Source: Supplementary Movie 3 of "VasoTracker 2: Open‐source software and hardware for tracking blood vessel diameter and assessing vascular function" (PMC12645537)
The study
The authors present free software and low-cost hardware that measure the diameter of blood vessels, including isolated arteries held on glass cannulas and pressurised.

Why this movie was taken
It is a screen recording of the software during an automated pressure experiment. Lower right is the live brightfield camera view of the vessel with tracking lines overlaid (outer diameter blue, inner diameter green). Left are scrolling graphs of outer (top) and inner (bottom) diameter; numbered green vertical lines match entries in the event table. Top panels show settings, pressure, countdown and elapsed time (01:55:19 in the last frame, so playback is greatly sped up). Logged events include set pressures in mmHg and a change to calcium-free solution (PSS) at 01:00:34. The vessel is probably a mouse or rat mesenteric artery; species is not stated. Scale is set to 1.0 µm/pixel, so calibration is uncertain.

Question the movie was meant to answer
Can the software run a pressure protocol while tracking the vessel, and how does diameter behave with pressure and bath solution?

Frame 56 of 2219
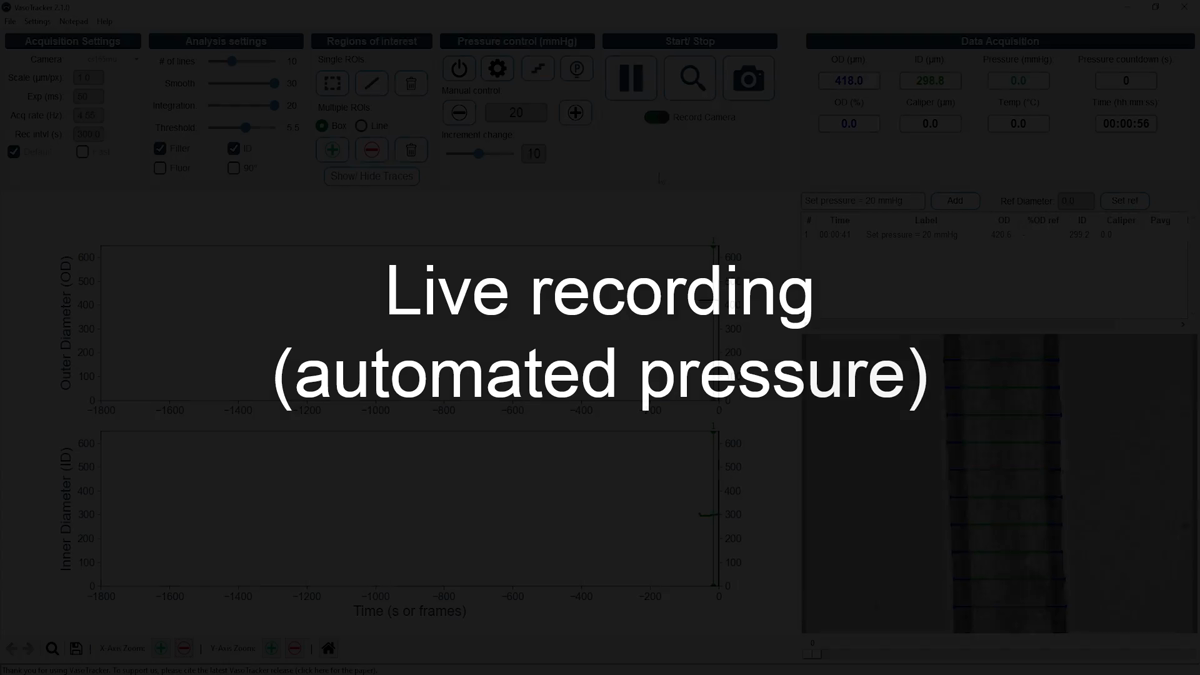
An isolated small artery, probably mesenteric, is held at a low set pressure, with its lumen open and its wall still thick. That wall has an endothelial lining, a media of circumferential smooth muscle, elastin and collagen that bear passive load, and an outer adventitia. In brightfield, the wall appears as two dark bands flanking the paler lumen.

In resistance arteries generally, raising pressure stretches the wall and depolarises the smooth muscle. Calcium then enters through voltage-gated channels and activates myosin, so the muscle can hold or narrow the lumen against the load, which is the myogenic response. Pressure steps will test how far this artery distends or resists. Calcium-free solution should later remove active force, leaving the passive mechanics of the matrix.

Only 56 s into the recording, the one logged event is a set pressure of 20 mmHg. The outer diameter is about 418 µm and the inner about 300 µm, so each wall is roughly 60 µm thick, or a fifth of the lumen width; that ratio holds even if the calibration is off. The diameter is fairly even along the segment, with no local constriction. The pressure readout shows 0.0, so the actual pressure is unconfirmed, and one diameter cannot reveal how much tone the muscle carries.

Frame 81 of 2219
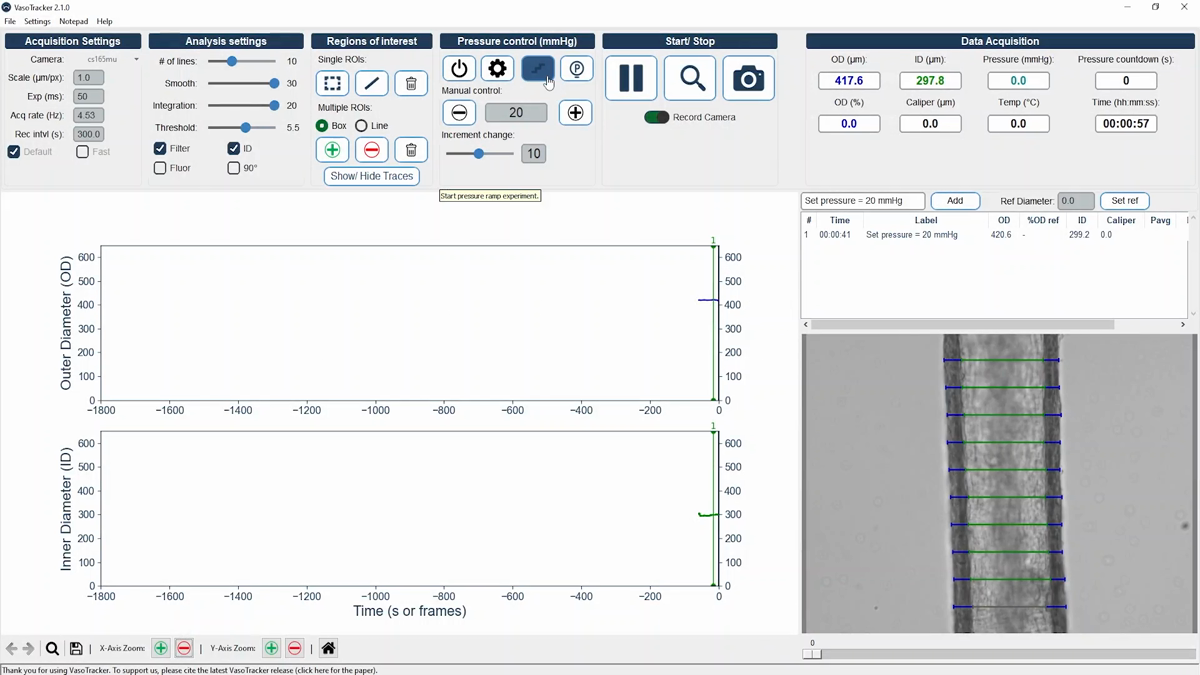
The artery is holding a steady baseline. Only about a second passes, and the outer diameter stays near 418 µm and the inner near 298 µm, with no dilation, constriction or rhythmic vasomotion. Since the 20 mmHg step was logged at 41 s, the outer diameter has slipped from 420.6 to 417.6 µm, under 1%, too little to count as a myogenic constriction.

A steady diameter means that wall tension balances the distending pressure. If the lumen really is at 20 mmHg, the lumen-to-wall proportions give a mean circumferential stress of only about 7 kPa. In arteries generally, elastin carries much of such a low load while most collagen stays slack, so this vessel probably has room to distend. Any share borne by smooth muscle tone cannot be separated yet. The operator is pointing at the control that starts the pressure ramp, but no new step is logged, so this is the pre-ramp reference.

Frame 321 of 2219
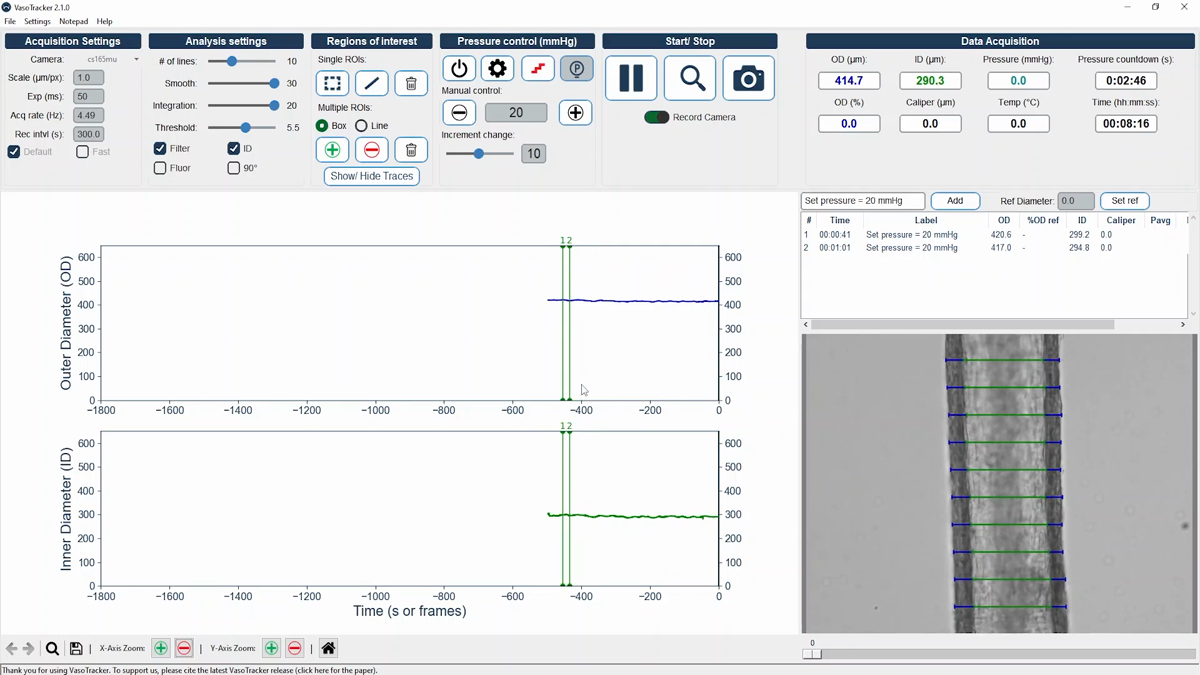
The artery stays close to its resting diameter through more than seven minutes at a 20 mmHg set pressure, with at most a slight early narrowing. The second 20 mmHg entry, at 1:01, starts the automated protocol without changing the set load, and the countdown shows a roughly ten-minute hold. The lumen slips from about 298 to 289 µm by 2:16, then wanders between about 286 and 296 µm with no further trend and no clear vasomotion rhythm, reading 290.3 µm at 8:16. The outer diameter falls less, from 417.6 to 414.7 µm.

A nearly incompressible wall thickens as it narrows, so the lumen should shrink more than the outer edge, though conserved wall area predicts only about 4 µm of the 7.5 µm seen, so inner-edge noise probably contributes. Weak smooth muscle tone could cause the rest, but so could a small pressure drift. In many resistance arteries 20 mmHg is below the range where myogenic tone is strong, so the lack of a large constriction does not show that the muscle is unresponsive.

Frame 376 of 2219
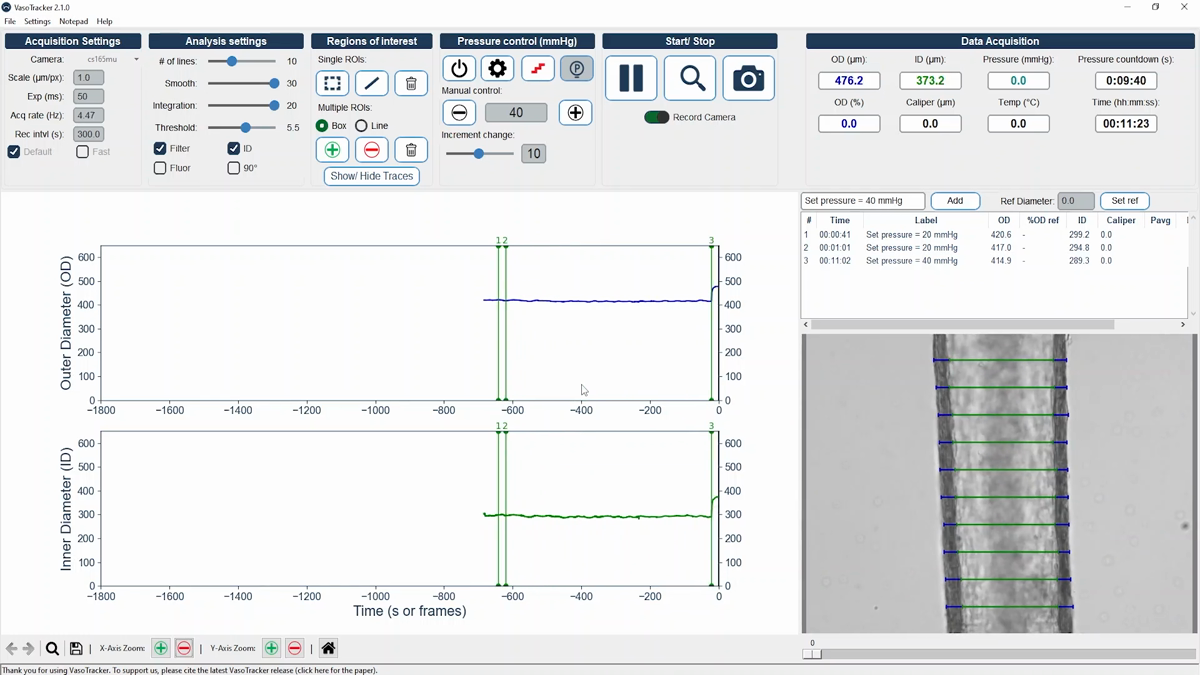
The artery yields to its first pressure step: after 20 to 40 mmHg is commanded at 11:02, the outer diameter rises within 21 s from 414.9 to 476.2 µm and the inner from 289.3 to 373.2 µm. Until then it held steady, so the slight early narrowing did not build into progressive tone. The distension shows that the load really rose, despite the 0.0 readout.

The wall thins from about 63 to 51 µm while its calculated cross-sectional area changes by only about 1%, as expected of nearly incompressible tissue stretched around its circumference with little lengthening. If the set pressures are true, mean wall stress roughly triples, from about 6 to 19 kPa. Elastin is probably stretching and collagen beginning to straighten; the steep rise easing into a slower one fits viscoelastic creep. No constriction opposes the stretch yet, but myogenic responses often take tens of seconds to minutes, so it is too early to call the muscle inactive.

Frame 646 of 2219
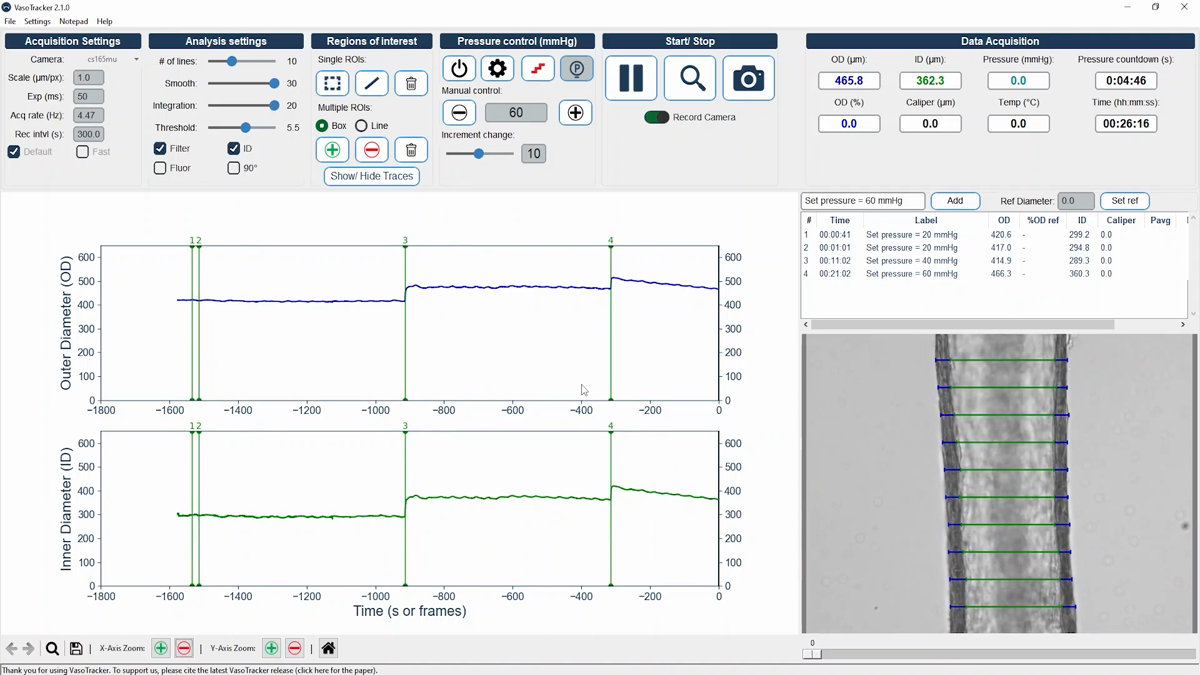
The artery now pushes back against pressure, the first convincing sign of myogenic tone. At 40 mmHg the lumen peaks near 380 µm at 11:36, then recedes to 366 µm by 12:03, perhaps a first muscle contraction or a brief pressure overshoot. It mostly wanders between 365 and 379 µm after that, the outer diameter moving with it as real diameter changes should, and narrows over the last two minutes to 360 µm. The step to 60 mmHg at 21:02 distends the lumen to about 419 µm within 7 s, but narrowing begins almost at once and continues at about 11 µm per minute to 362 µm by 26:16, essentially its pre-step width despite the higher set load.

Passive creep would widen the vessel, so the muscle is probably shortening: stretch depolarises it, calcium enters and myosin is activated. The wall thickens from about 47 to 52 µm with its cross-sectional area nearly conserved, and most of the segment narrows. If 60 mmHg is real, mean wall stress falls from about 35 to 28 kPa. A slow leak could also shrink the lumen, and the 0.0 readout cannot exclude it; calcium-free solution should help separate these.

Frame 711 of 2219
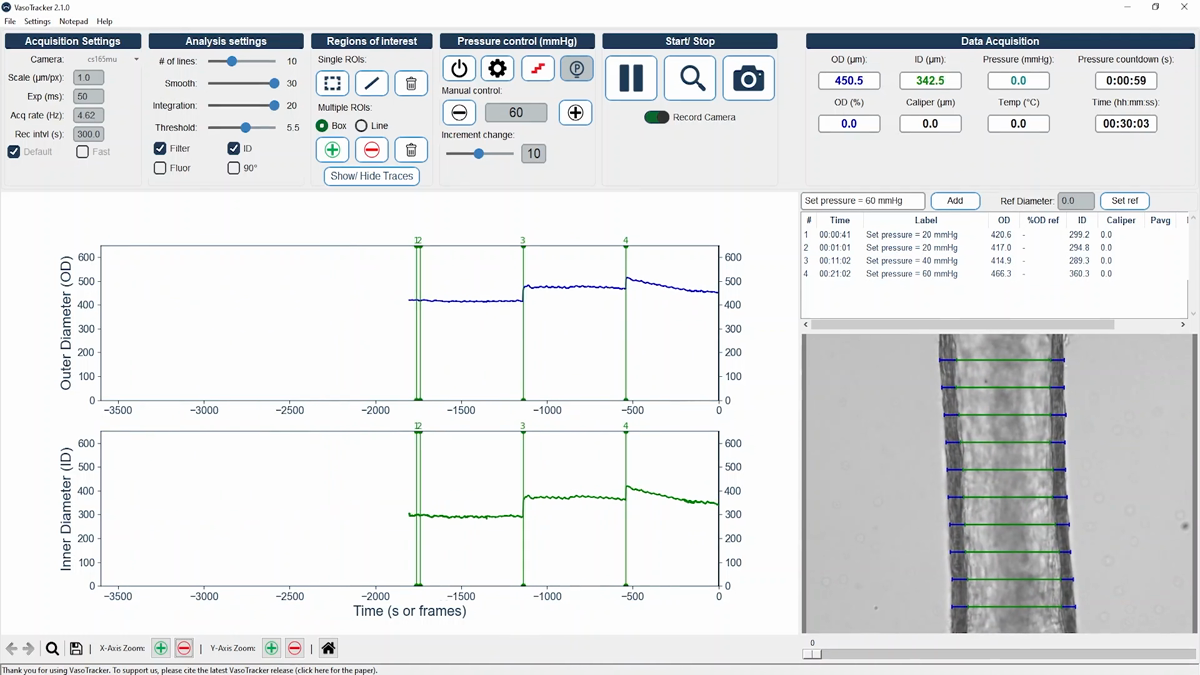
The artery has moved beyond recovering its earlier size. Although the set pressure is still 60 mmHg, its lumen shrinks from 362 to 342.5 µm by 30:03, about 5% below its width just before the step from 40 mmHg. Narrowing this far strengthens the case for myogenic constriction, because a leak would have to drop the true pressure below 40 mmHg to do the same; the 0.0 readout still cannot exclude that.

The constriction is slowing: the lumen loses about 13 µm in the first 80 s, but only about 7 µm, with small wobbles, over the next two and a half minutes. The smooth muscle is probably approaching a new balance as narrowing and wall thickening lower the stress that drives it. The wall reaches 54 µm with its cross-sectional area unchanged, and mean stress, if 60 mmHg is real, eases from about 28 to 25 kPa, still above the roughly 18 kPa at 40 mmHg. No full plateau has formed.

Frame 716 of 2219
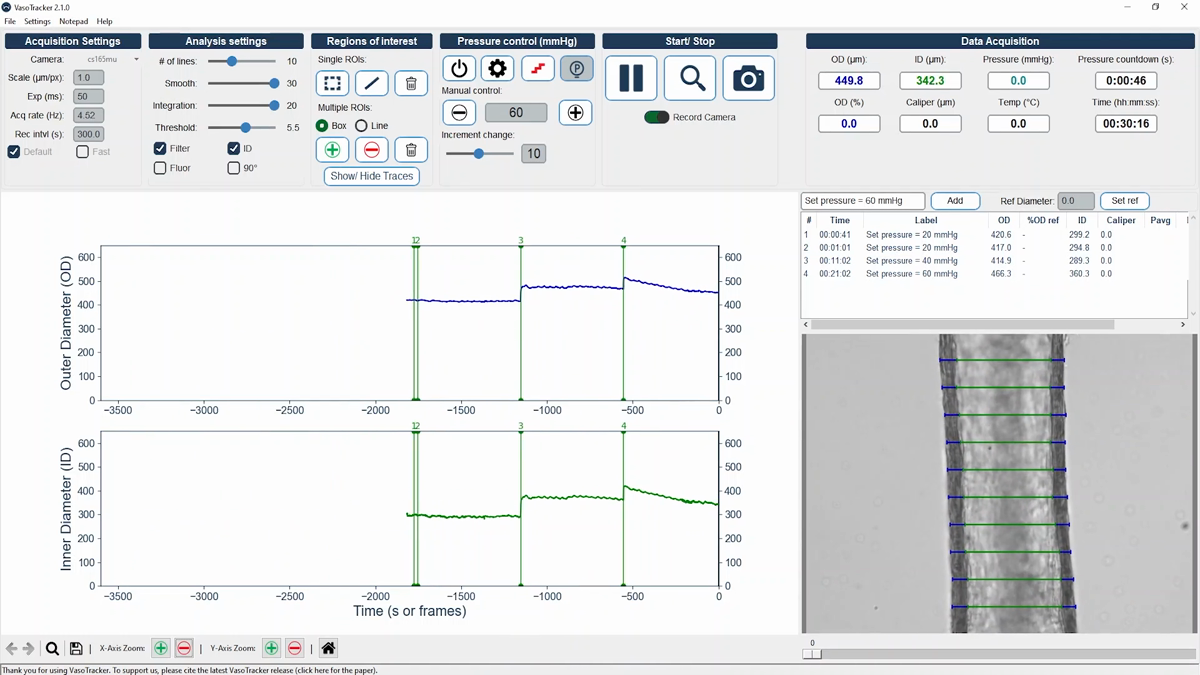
The artery does not visibly change over these 13 s: at a set 60 mmHg the lumen goes from 342.5 to 342.3 µm and the outer diameter from 450.5 to 449.8 µm, within the usual wobble. Even the recent slow narrowing would have taken only about 0.6 µm off the lumen in this time, so the pause cannot tell a true plateau from continued slow constriction.

The wall is therefore close to balance, with smooth muscle force, if this is myogenic tone, and stretched matrix together holding the distending load. The lumen remains about 18% wider than just before the step from 20 to 40 mmHg, so the constriction has offset only part of the total distension. With 46 s left on the countdown, this is essentially the end-of-step diameter from which the next response will be judged.

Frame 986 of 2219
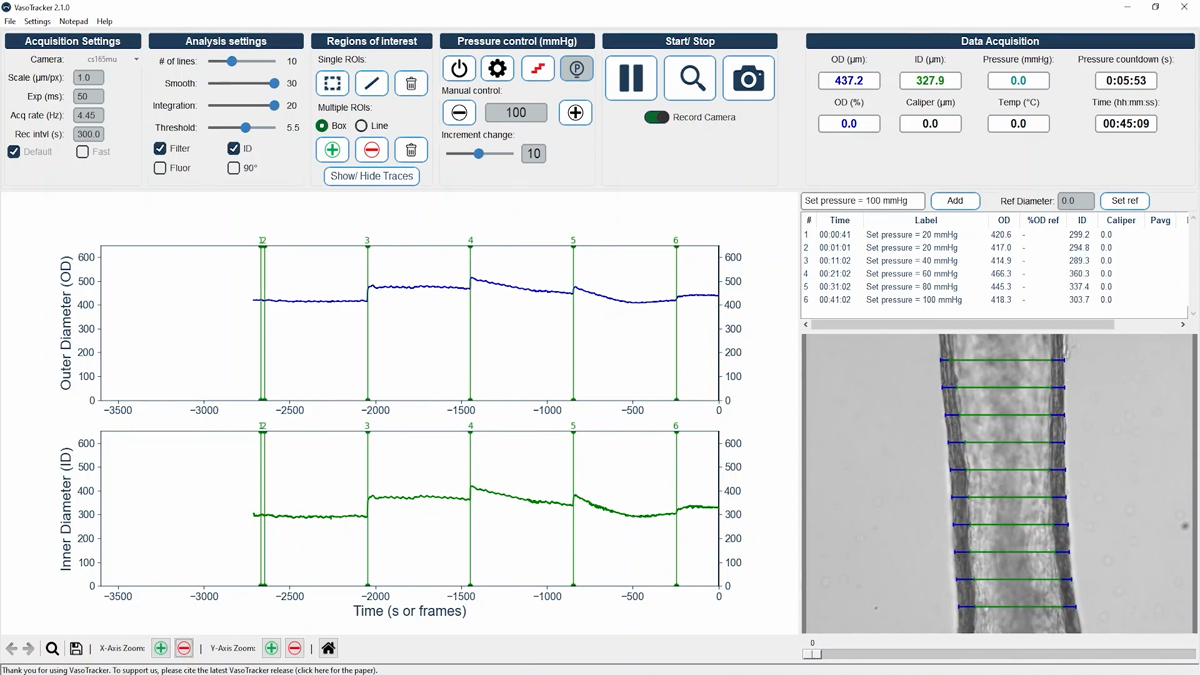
The artery shows its strongest myogenic constriction at 80 mmHg, then only partly resists 100 mmHg. The pause at 60 mmHg was not a plateau: the lumen reached 337 µm by the 31:02 step. Pressure stretches it to roughly 380 µm, then it narrows to about 291 µm between 37:23 and 38:29, close to its width at 20 mmHg. The smooth muscle is probably shortening strongly through calcium-activated myosin, thickening the wall to about 59 µm, though the lumen may be slightly narrower still because some inner edges are drawn within the wall. A leak is now a weaker explanation, since it would have to bring the load down to about 20 mmHg.

The lumen then reopens to 304 µm before any new step, suggesting partial relaxation or pressure drift. The 100 mmHg step adds a distension that builds unusually slowly, to 317 µm within 7 s and about 335 µm only after more than a minute, possibly carrying on that reopening. The total gain is far less than the 84 µm at the first step, as expected of an actively stiffened wall. The lumen has since eased only to 328 µm. If pressures are true, stress is about 40 kPa, so active force may be nearing its limit.

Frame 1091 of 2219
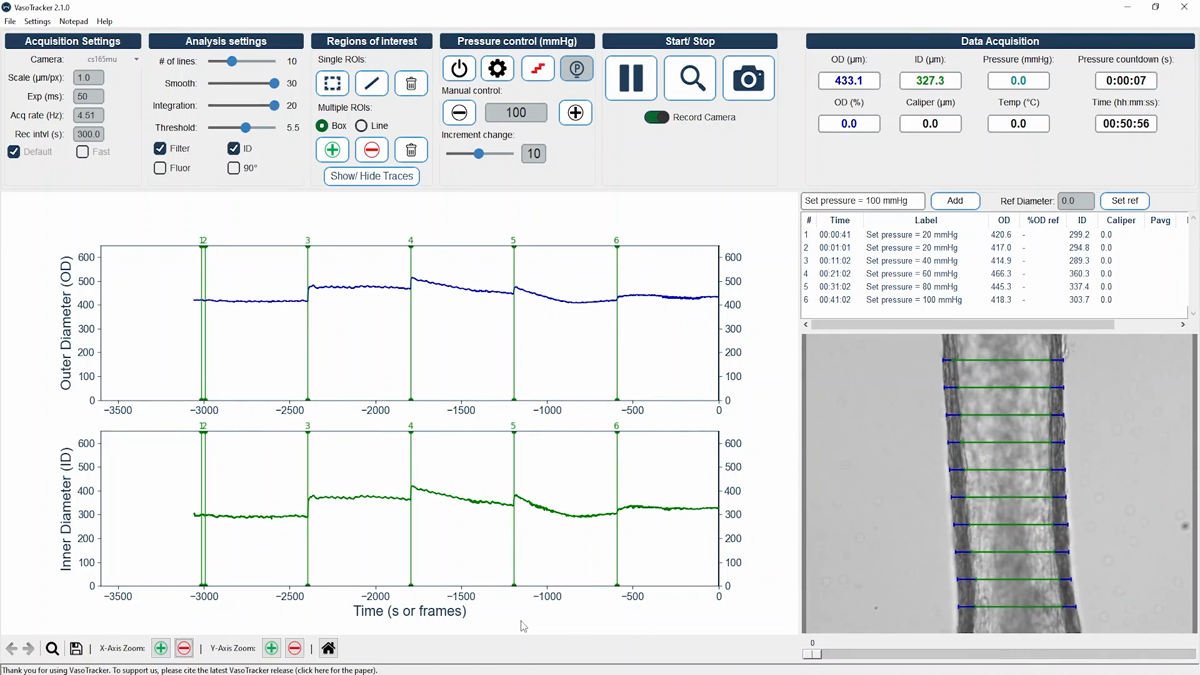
The artery has settled into balance at a set 100 mmHg, with no further net constriction. Between 45:09 and 50:56 the lumen dips slowly from 327.9 to 322.5 µm by 48:43, then returns to 327.3 µm. This single shallow wander, unlike the sustained narrowing at 60 and 80 mmHg, supports the idea that active force is nearing its limit.

The muscle has probably not simply given way: the lumen is about 9% narrower than the 360 µm at the end of the 40 mmHg step, and passive tissue should not be narrower at a higher load. Yet it remains about 8% wider than just before the 100 mmHg step, so that distension was not reversed. Smooth muscle and stretched matrix probably share a mean stress near 41 kPa if the pressure is real.

The outer diameter dips by 11 µm and ends 4 µm smaller without matching lumen narrowing, probably tracking error, since some measuring lines are rejected near the dip. With 7 s left, this is effectively the end-of-step value.

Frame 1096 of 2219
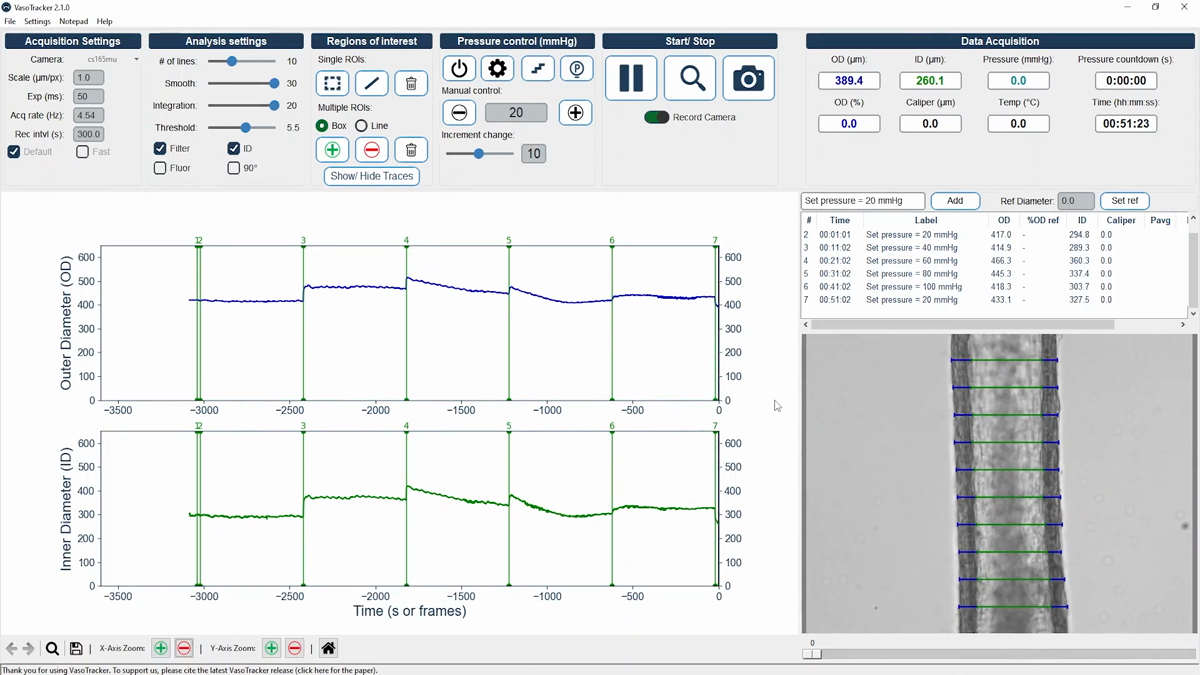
The artery recoils as its load is removed, because stretched elastin and tone-bearing muscle suddenly have little pressure to oppose them. The automated ramp ends with a drop from 100 to 20 mmHg at 51:02. The lumen falls from 327.5 to 275.1 µm within 7 s, then more slowly to 260.1 µm by 51:23, as in viscoelastic recoil. The wall thickens from about 53 to 65 µm, and if the pressures are true, mean stress drops roughly eightfold, to about 5 kPa.

The lumen is now about 10% narrower than at the end of the first 20 mmHg hold. Passive creep would tend to leave it wider, so the muscle has probably retained tone built up at higher pressures, though a pressure undershoot is possible. The large recoil also weakens the leak explanation, since the artery was clearly under a much higher load at 100 mmHg. Myogenic relaxation at low pressure would show as reopening, but none is visible yet.

